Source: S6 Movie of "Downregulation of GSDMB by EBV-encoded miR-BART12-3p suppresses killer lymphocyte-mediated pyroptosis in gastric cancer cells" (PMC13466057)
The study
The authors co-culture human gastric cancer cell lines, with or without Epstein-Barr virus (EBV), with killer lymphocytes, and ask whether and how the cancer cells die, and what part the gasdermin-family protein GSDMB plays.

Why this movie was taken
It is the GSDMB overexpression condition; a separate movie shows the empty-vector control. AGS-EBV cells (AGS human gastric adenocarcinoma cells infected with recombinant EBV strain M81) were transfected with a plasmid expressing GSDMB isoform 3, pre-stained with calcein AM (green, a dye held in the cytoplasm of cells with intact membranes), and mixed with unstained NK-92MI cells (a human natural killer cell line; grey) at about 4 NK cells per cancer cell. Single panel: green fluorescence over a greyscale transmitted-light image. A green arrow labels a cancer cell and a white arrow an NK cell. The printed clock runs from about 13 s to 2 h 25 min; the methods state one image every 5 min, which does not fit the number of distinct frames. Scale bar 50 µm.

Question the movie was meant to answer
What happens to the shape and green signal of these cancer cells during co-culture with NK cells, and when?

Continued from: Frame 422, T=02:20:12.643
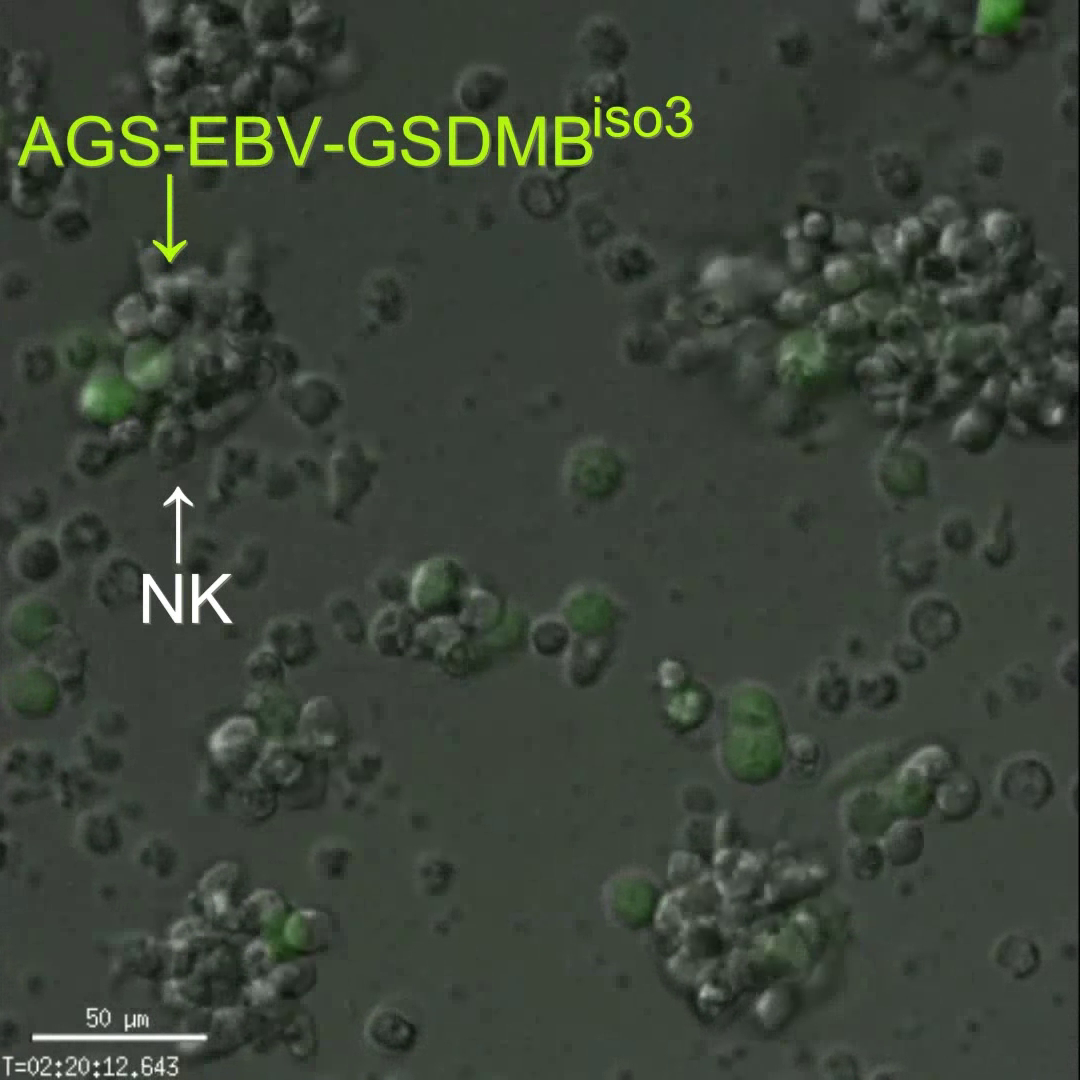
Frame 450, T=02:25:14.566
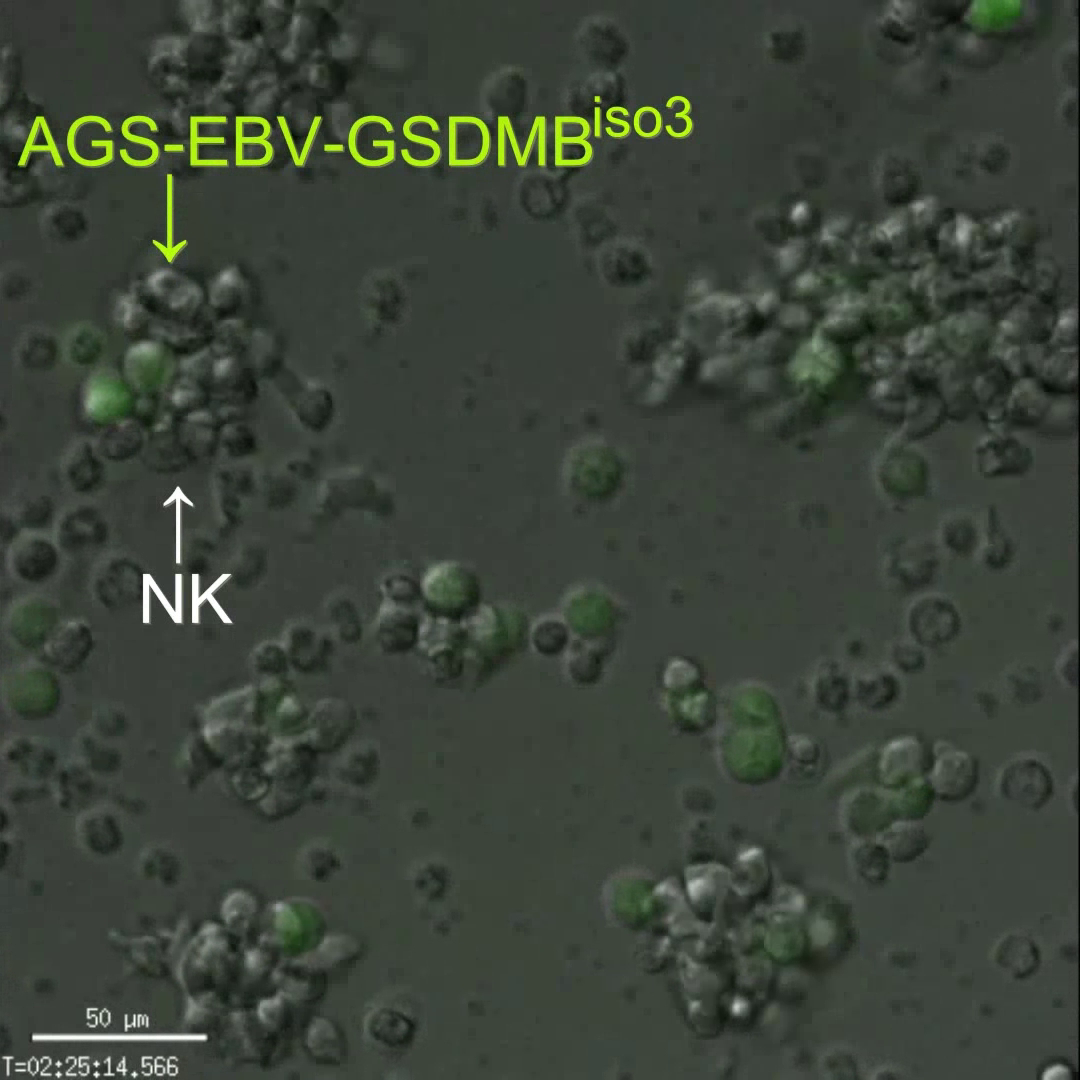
The killing phase appears largely spent: no further cancer cell clearly loses its membrane barrier, so the probable count stays at about twenty-three and NK cells mainly reposition lysed targets. The ghost beside the lower-left NK cluster shows again as a dim sphere about 14 µm across once the overlying unstained cell has moved off, so it had kept its rounded shape. Another dim sphere becomes distinct in the lower cluster as its NK neighbours shift, while the large mass again reshapes around its granular ghost. The isolated ghosts stay put and keep residual dye.

The brightest arrowed cell and the upper-edge cell remain filled, the former despite over two hours near NK cells. It has slowly paled to about a third of its signal at 40 min, but still exceeds the ghosts; fading, slow leak or overlying NK cells could each contribute. Over the whole movie, many cancer cells blebbed or ballooned for tens of minutes, then lost calcein abruptly and asynchronously, mostly after one hour. This fits GSDMB-driven pyroptosis, but attributing it to GSDMB requires the vector control.

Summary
NK-92MI cells attack the GSDMB-transfected cancer cells, which first blister and then lyse. In other work, granzyme A from NK cells cuts GSDMB, and forms containing exon 6 then cause pyroptosis (PMC10154425); calcein here reports only whether the membrane still holds cytosol. About two dozen cancer cells start intact. Over the first 10 min, NK cells migrate and gather around some of them. Probable blebs appear by 15–20 min, then spread and enlarge, some growing pale as water entry probably dilutes their cytosol. The first cell loses its dye between 35 and 40 min, and two more follow by 60 min. Most losses come between 70 and 110 min, bringing the probable count to nineteen, and to about twenty-three by 2 h 15 min. Cell and blebs often empty together within one five-minute interval, leaving dim ghosts. NK cells meanwhile merge into contracting clusters that drag some ghosts along. At 2 h 25 min two cells still hold clearly more dye than the ghosts.

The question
The cancer cells put out calcein-filled blebs from about 15–20 min, many blebs swell into pale balloons of roughly 15–20 µm, and the cells then lose most of their dye, usually abruptly and out of step, mainly after 1 h. Intact cells fade gradually too, but the losses stand out as sudden drops. Most parent bodies keep roughly their size, so the ballooning is largely local. The frames at 13 s, 40 min, 1 h 15 min, 1 h 50 min and 2 h 25 min show the sequence. The movie answers the question about shape and signal clearly, although overlap makes the count approximate. In the companion empty-vector movie, the brightly filled area falls only to about half by 2 h 25 min, against less than a tenth here, and many attacked cells turn knobbly and fragment, with few large pale balloons. That supports a GSDMB effect. It is one denser field, transfected cells are unmarked, and neither movie reports GSDMB cleavage, so perforin or bleb rupture could still make the final breach.

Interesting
1. Lysis away from broad NK contact. The upper spindle still carries a growing bleb at 1 h 15 min with most NK cells off its side, and empties by 1 h 25 min. An earlier hit may commit a cell to slow failure. I am moderately confident; NK-free and perforin-deficient NK controls, with a granzyme reporter, would test it.

2. Long, variable delay before lysis. Blebbing lasts tens of minutes, up to about 90 min in the lower left-edge cell, and adjoining lobes empty 40 min apart. Membrane repair, which blunts gasdermin killing in other tumour cells (PMC9592600), hit size or GSDMB dose could set the delay. The delay is clear, its cause is a guess; tagged GSDMB, calcium imaging and ESCRT-III inhibition could separate these.

3. Blebs as separate compartments. Most drain with their cell, but a few appear to outlast it or burst first: at 1 h 50 min a pale sphere stays filled beside dim cells, then vanishes by 2 h. Sealed necks could limit damage. Confidence is low because necks are unresolved; membrane-labelled confocal imaging and photobleaching of single blebs would test continuity.

